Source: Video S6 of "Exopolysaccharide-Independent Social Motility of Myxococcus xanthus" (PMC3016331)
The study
The authors ask what type IV pili, exopolysaccharide (EPS) and the underlying surface each contribute to S motility. They film wild-type and mutant cells on different surfaces under a viscous 1% methylcellulose medium.

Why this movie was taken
It shows strain MXH2265 (ΔaglZ), which lacks the other motility system (A motility) but makes pili and EPS, on polystyrene. The caption reads "unblocked blocked"; it is most likely the unblocked (uncoated) surface, since the next video is the SuperBlock-coated one. Single panel, greyscale light microscopy, 60× objective, 32°C; cells are the dark rods. There is no fluorescent marker. Coloured dots and lines are added by tracking software: one colour per selected cell, the line being its path so far; the methods say cells were tracked at the leading pole. Images were taken 10 s apart; many file frames are repeats (about 56 distinct of 134). No clock or scale bar is visible.

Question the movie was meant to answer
How do isolated cells and cells in groups behave on this surface, and what paths do they take?

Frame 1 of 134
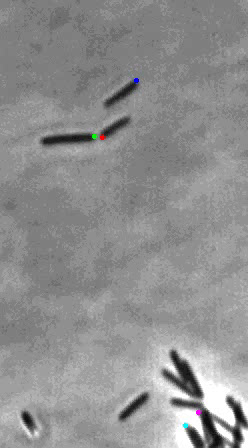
These rod-shaped *Myxococcus xanthus* cells can pull themselves across a surface by S motility. In other work, type IV pili extend from the leading pole, attach to the substrate or to exopolysaccharide (EPS), and retract under the PilT motor, dragging the cell forward. EPS on neighbouring cells is thought to provide anchorage and promote retraction, which would explain why this motility is usually social. Deleting *aglZ* disables A motility but leaves pili and EPS, so active travel here should be pilus-driven. The viscous methylcellulose medium is known to allow even isolated cells to move this way. The test is whether cells on polystyrene, probably uncoated, need neighbours to move, and whether company changes their paths.

At the start, the population offers both conditions. Several rods lie apart, including two short cells and a longer one, perhaps nearer division, whose pole almost meets one short cell's pole. Another group is crowded and splayed, with cells touching along their sides or converging at their poles, close enough for pili to reach neighbouring EPS. A stubby cell standing apart may be tilted off the surface. Three tracked cells are in the sparse area and two are in the group; none has a path yet, and pili and EPS are invisible here, so motility cannot yet be judged.

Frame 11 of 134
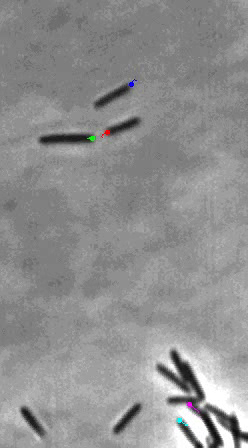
Isolated cells are already moving by themselves, so this interval, probably well under a minute, shows displacement without contact. The short upper cell backs away steadily along its axis, while its neighbour moves the opposite way, leaving the longer cell; drift or flow would carry both together. In both, the marked pole trails so far, so they may be pulling from the other pole. The long cell slides back, then returns almost to its start. Such jerky travel would fit pili that attach, retract and let go, though the frames cannot separate that from polarity switching.

The standing cell was indeed tilted: one pole stays nearly fixed while the other swings to one side, then back until the cell lies flat. It is probably tethered by that pole.

In the group, both tracked cells edge forward, the splayed rod slides outward, and neighbours behind them rearrange. The side-by-side rods barely shift, perhaps held by adhesion.

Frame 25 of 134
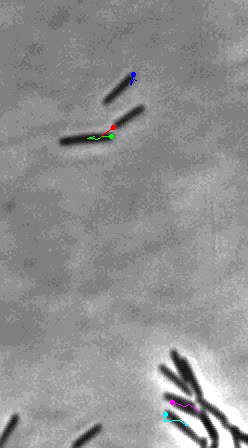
Cells away from the group are still pulling themselves along, so pilus-driven movement on this surface does not need contact with a neighbour. The largest displacement is an isolated cell's: over roughly half a minute, the untracked rod beside the group travels about a cell length along its axis, away from the group and in unequal steps. The other untracked loner instead swings its lower pole across while its upper pole stays near its place, probably held by a pilus or by adhesion.

The long cell now makes net forward progress behind its marked pole, almost reaching the short cell's trailing end. The upper short cell pivots and shifts back toward its marked pole, so its earlier backing was not sustained; a reversal or a pull from an old attachment could explain this.

Within the group, both tracked cells advance outward on kinked paths, and a neighbour swings nearly parallel to one of them. The bundled rods hardly move. Adhesion could hold them, though opposing pulls would look the same.

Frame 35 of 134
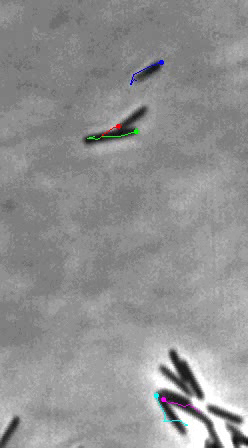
The upper short cell now makes the clearest solo run: in roughly 20 seconds it swings to a new heading and advances about three-quarters of its own length, with the marked pole in front. Having first backed away, it has reversed direction. A switch in the pole that pulls is likely, but a change in which pole has grip would look similar.

The long cell speeds up and slides past the trailing end of the other short cell, which has almost stalled. This contact neither stops the long cell nor carries the short one along. EPS on the short cell could offer its pili extra grip, though substrate attachment alone could do the same. The loner near the group continues away along its axis and leaves the field.

In the group, the outer tracked cell pivots as its leading pole moves up to its neighbours' poles, while the other inches forward. A rod opposite breaks contact with the bundle, whose remaining cells hardly move, so cell-cell adhesion here is reversible.

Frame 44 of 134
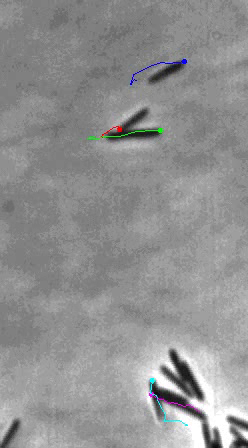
Cells in both settings keep advancing, but the outer group cell changes course far more than the others. The upper short cell continues its solo run with the marked pole ahead, covering a little over half its length in roughly 20 seconds, mostly in the later part. The long cell does the opposite, gliding fastest at first and then slowing, while its rear still lies against the stalled short cell. Contact therefore does not set a common pace. Each cell probably depends on its own intermittent pilus attachments and retractions.

In the group, the outer tracked cell first pushes outward across its neighbours' poles, then swings sharply so its leading pole points toward the splayed rod of the bundle. Its rear fades out of focus as it turns, so the cell has probably lifted behind while gripping in front. Pili catching that rod's EPS could pull it round, though a new hold on the polystyrene would do the same. The other tracked cell advances until its tip meets this cell's flank. The rod that had left the bundle withdraws further, while the bundle itself stays nearly still.

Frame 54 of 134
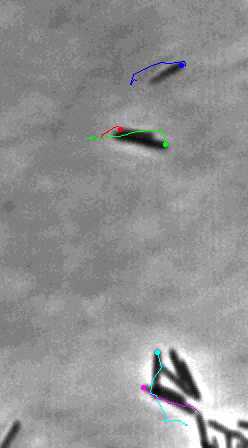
Contact now redirects cells without stopping them. The outer tracked cell drives forward until its leading pole meets the free end of the bundle's splayed rod, then bends its course slightly and slides past, about two-thirds of a cell length in roughly 20 seconds. Pili gripping EPS on that rod could have drawn it in, but carrying on beyond means it needed further anchorage, on the other bundle cells or on the polystyrene. The second tracked cell creeps outward until its tip emerges across the first cell's rear, so touching cells can still move on different headings. The bundle again stays put.

In the isolated pair, the stalled short cell abruptly swings about its marked pole and comes to lie along the long cell, whose leading pole swings sideways the same way. Mutual attraction alone would turn them toward each other, so the long cell was probably pulled sideways by its own pili while the short one was drawn onto it. The upper short cell, without contact, stalls and slips back slightly.

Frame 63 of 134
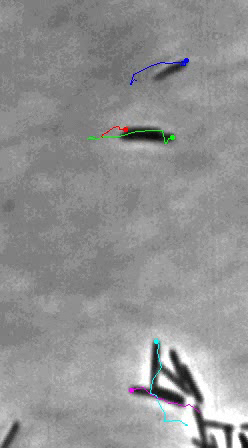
Both tracked group members are now pulling outward onto open surface, so neighbouring EPS directly ahead cannot be their only anchorage. Over roughly 20 seconds the outer cell pushes its leading pole past the splayed bundle's tips, quickly at first and then more slowly, with no cell in front of it. The second cell slides out across that cell's rear, curves slightly, and opens a gap behind its trailing end. Pili holding the polystyrene, perhaps with EPS deposited there, would explain both, although sideways grips on neighbours remain possible. The bundle shifts only slightly, while cells farther behind regroup, one closing against an upright rod.

In the isolated pair, the two cells swing back together and advance a little, still side by side. Unlike the earlier pass, contact now goes with shared movement: adhesion may let the long cell carry the short one, or both may be pulling. The upper loner makes a small forward step late on, so its stall was temporary.

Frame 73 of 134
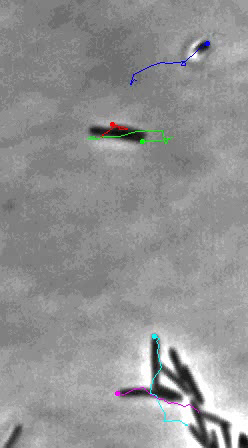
The long cell now reverses: it slides backward along its axis, about half its length in roughly 20 seconds, most of it late, with its marked pole trailing. The short cell lying against it shifts the same way but less than half as far, so the two slip past each other. Adhesion may drag the short cell along, but the link is loose, and the short cell could also be pulling at its own marked pole. The long cell has probably begun pulling from its opposite pole, although release from a stretched attachment could also recoil it.

The upper loner, without any contact, lunges forward much of its length in a single step, then foreshortens with a bright fringe, suggesting that it tilts off the surface. Retraction of firmly attached pili could give such a jerk and leave one pole tethered.

In the group, the second tracked cell continues onto open surface, its body bending as its front turns. The outer tracked cell only inches ahead, while the bundle holds.

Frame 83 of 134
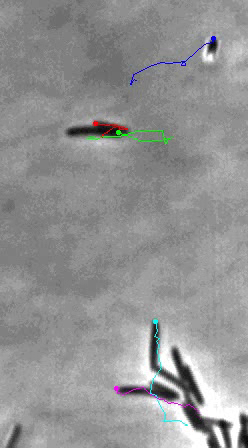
The long cell keeps travelling backward, so its reversal was more than recoil from one stretched attachment: over roughly 20 seconds it covers a bit under half its length in unequal steps, the largest last, with its marked pole still trailing. Pulling by pili from the opposite pole now looks likelier. The short cell alongside goes the same way, marked pole first, about three-quarters as far, so the pair is more tightly coupled than before. It cannot simply be towing the faster long cell; adhesion, its own pulling, or both could move it.

The upper loner pivots about its nearly fixed marked pole while its foreshortened, bright-fringed body swings round, which supports a tether at that pole.

In the group, the outer tracked cell advances about a third of its length onto open surface, its rear sliding off the second cell until only the splayed rod's tip touches it. The second cell stalls, merely swinging its front slightly. The bundle holds while cells behind press toward its base.

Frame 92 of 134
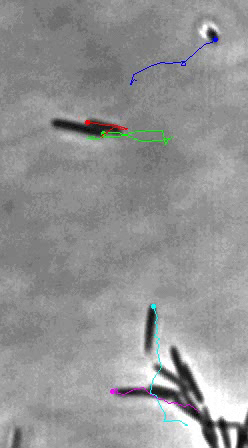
The outer group cell now pulls itself free of its neighbours. It inches outward at first, then in the last step jumps about a quarter of its length, leaving a clear gap between its rear and the splayed rod's tip. With nothing ahead, its pilus anchorage is probably on the polystyrene or EPS deposited there. Its rear may have been held by adhesion until that link gave way, though a stronger pull alone could explain the jump.

The second tracked cell only creeps forward, while a cell from the bundle's base moves up and closes the gap behind it. The group thus loses one contact while making another.

The long cell continues backward in two fairly similar steps, and the short cell follows about half as far, moving mainly in the first. They are slipping more again, so their coupling is variable. The upper loner's body flips to the opposite side of its nearly fixed marked pole and stands almost upright, strengthening the case for a tether there; drag or pilus pulling could swing it.

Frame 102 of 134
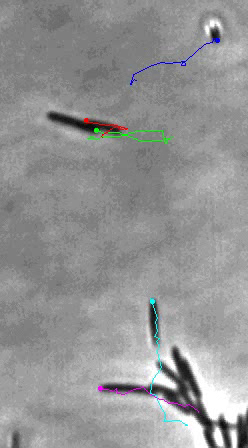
The freed outer cell now gains little ground. Its marked pole moves outward slightly and then slips back, while its rear swings about its fairly steady front. The cell is probably gripping near its leading pole, and letting go behind has left its rear free to pivot. The slip would fit a pilus attachment that stretches or releases, though drag could contribute.

The second tracked cell does the opposite: almost still at first, it then jumps about a quarter of its length onto open surface, sliding along the follower at its rear, which hardly moves. The follower is therefore unlikely to be pushing it. Anchorage ahead on polystyrene or deposited EPS is likelier, and the jump suggests sudden release or a stronger retraction.

The long cell backs roughly a tenth of its length and then stalls, while the short cell barely advances, so their coupling stays loose. The upper loner's raised body swings slightly about its fixed pole without standing any straighter, still apparently tethered, and the bundle holds.

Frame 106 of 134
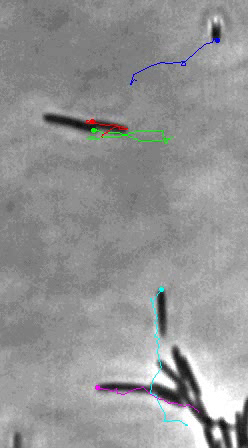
The freed outer cell is pulling itself along again after its stall. Within about 10 seconds it shifts about a third of its length, both outward and sideways, while its axis turns little. Its whole body moves obliquely rather than gliding along its axis, which probably means that pili at its leading pole grip off to one side and its rear is only weakly attached. Drift could move a loosely held cell this way, but its neighbours do not share the shift, so general flow is unlikely.

In the isolated pair, the cells now slide in opposite directions while still touching. The long cell backs away slightly further, and the short cell's marked pole slips the other way by a small part of its length. Neither is simply towing the other here, so each is probably pulling separately, though recoil of the short cell is possible.

The upper loner looks less foreshortened, so its body may be tipping down about its tethered pole. The second tracked cell only creeps outward, and the bundle holds.

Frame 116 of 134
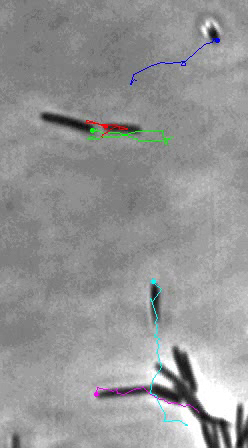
The short cell of the isolated pair now pulls away from its partner in two steps, the second larger, covering over a third of its length in roughly 20 seconds with its marked pole trailing. The long cell only edges backward, so by the end the two no longer lie side by side and meet at most near their poles. Such a sustained slide makes brief recoil less likely than a reversal, probably with pili pulling from the opposite pole, and shows that their adhesion can be undone.

The freed outer cell again shifts sideways and outward, about a quarter of its length and mostly in one step. Its rear blurs and a bright fringe appears along one flank, suggesting that it tilts off the surface while its front keeps hold.

The second tracked cell swings its leading pole sideways without advancing, perhaps because a new pilus grip lies off-axis or its rear is held by the follower. The upper loner's body swings and foreshortens again about its fixed pole, so its apparent tipping down did not last. The bundle shifts only slightly.

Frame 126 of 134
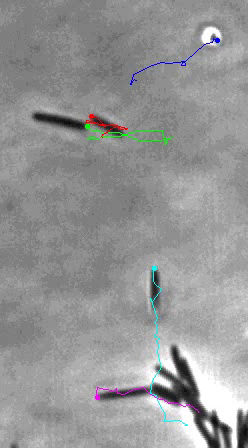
The short cell of the isolated pair turns back: in roughly 20 seconds its marked pole jumps over a third of its length toward the long cell, swings off the shared axis, then edges on while the body partly realigns. Its departure therefore did not last, so a stretched attachment pulling it both ways is as plausible as the polarity reversal I favoured. Pili at its marked pole now probably pull off-axis, toward either the long cell's EPS or the polystyrene. The long cell keeps backing away, by a smaller fraction of its length.

The freed outer cell advances about a third of its length in two steps, now along its axis and with no neighbour in contact, so its pilus grip is probably straight ahead. Its rear stays blurred, perhaps still lifted.

The upper loner shrinks to a bright ring over its fixed pole, suggesting it stands nearly upright there. The second tracked cell only swings slightly, while two side-by-side bundle cells slip a little, so their adhesion permits sliding.

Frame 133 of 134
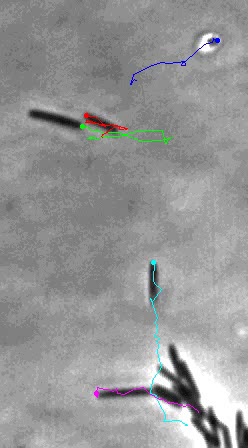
Cells with and without neighbours are still making small pilus-like steps as the movie ends. The short cell follows the long cell's backward slide, marked pole first, and both move a similar distance, about a tenth of the long cell's length. Their spacing hardly changes, so adhesion or pili gripping the long cell's EPS could couple them, though separate pulls on the polystyrene would look the same. The freed outer cell advances a little along its axis, out of contact with any cell, and its rear looks less blurred, so it may be settling onto the surface.

The upper loner's bright ring elongates about its fixed pole as the body tips slightly from upright, still apparently tethered. The second tracked cell swings its leading pole back sideways without gaining ground, and the bundle barely shifts.

Overall, neighbours are not required for movement here; contact sometimes redirects, couples or holds cells. Paths are jerky, with reversals in both settings. Pili and EPS were never visible, so their roles remain inferred.

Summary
Type IV pili are known to pull *M. xanthus* cells by attaching and retracting, and isolated *pilT* cells, which lack the retraction motor, do not move in 1% methylcellulose (PMC3158785). With A motility disabled, pili are the probable engine here. Times assume 10 s per distinct image; 29 distinct images give about 4.7 minutes in total. In the first 1.7 minutes (to frame 44), isolated cells moved alone: the upper short cell backed, reversed and ran forward, while the long cell slid past its stalled short neighbour. In the group, the outer tracked cell turned along its neighbours. By about 2.7 minutes (frame 73), the long cell had reversed, the upper loner had lunged and tilted up, and both tracked group members were heading onto open surface. The outer cell broke free at about 3.3 minutes (frame 92) and kept advancing. By the end (frame 133) it had gained between three and a half and four cell lengths, whereas the long cell had backed slightly past its start. The loner stayed apparently tethered by its marked pole, and the splayed bundle barely moved.

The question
The movie answers this partly. Isolated cells move without contact, in jerky steps with pauses, reversals and tethering (frames 11–44, 73–133). Group cells also step unevenly. Some turn at contacts and then travel outward (frames 44–73), one leaves (frame 92), and the bundle stays put. Paths are therefore kinked in both settings: the outer cell's was the longest net advance, while the long cell doubled back along nearly its own route. Contact can redirect, couple or hold cells but is not required. In the companion coated-surface movie (S7), two cells standing apart moved a third of a cell length or less, but others travelled well, so that contrast is only suggestive. With five tracked cells and no pilus-less or EPS-less control in the same movie, it cannot compare speeds reliably or assign roles to pili, EPS or polystyrene.

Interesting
First, the upper loner lunged, then stood up and swung about its marked pole (frames 73–133). In other work in this medium, cells attach to polystyrene by their pilus tips and stand without travelling, and cells lacking EPS do so about three times as often (PMC4731782). Pili are therefore likelier than EPS to clamp that pole. I am fairly sure of the tether, less sure of its cause. Labelled pili with interference reflection imaging, and a *pilA* mutant, would test it.

Second, the long cell retraced its route in reverse (frames 73–133). It may have switched polarity and followed EPS it had deposited, though a rod backing along its own axis would retrace its route without any trail. The reversal is clear; trail-following is a guess. Fluorescent lectin for EPS and a tagged polarity protein such as FrzS would test both; an EPS-deficient mutant should lose any trail preference.

Third, the freed outer cell shifted obliquely, body and all, with its rear later blurred (frames 106–116). Off-axis pili might drag a weakly attached body. In other work, cells that make EPS mostly move along their axis and are slower sideways, while cells lacking EPS move sideways more often and lose little speed (PMC4731782), so weak adhesion is a plausible cause. I am moderately sure, since nearby cells did not share the shift. Labelled pili, with tracking of both poles at faster frame rates, could separate pulling from drift.

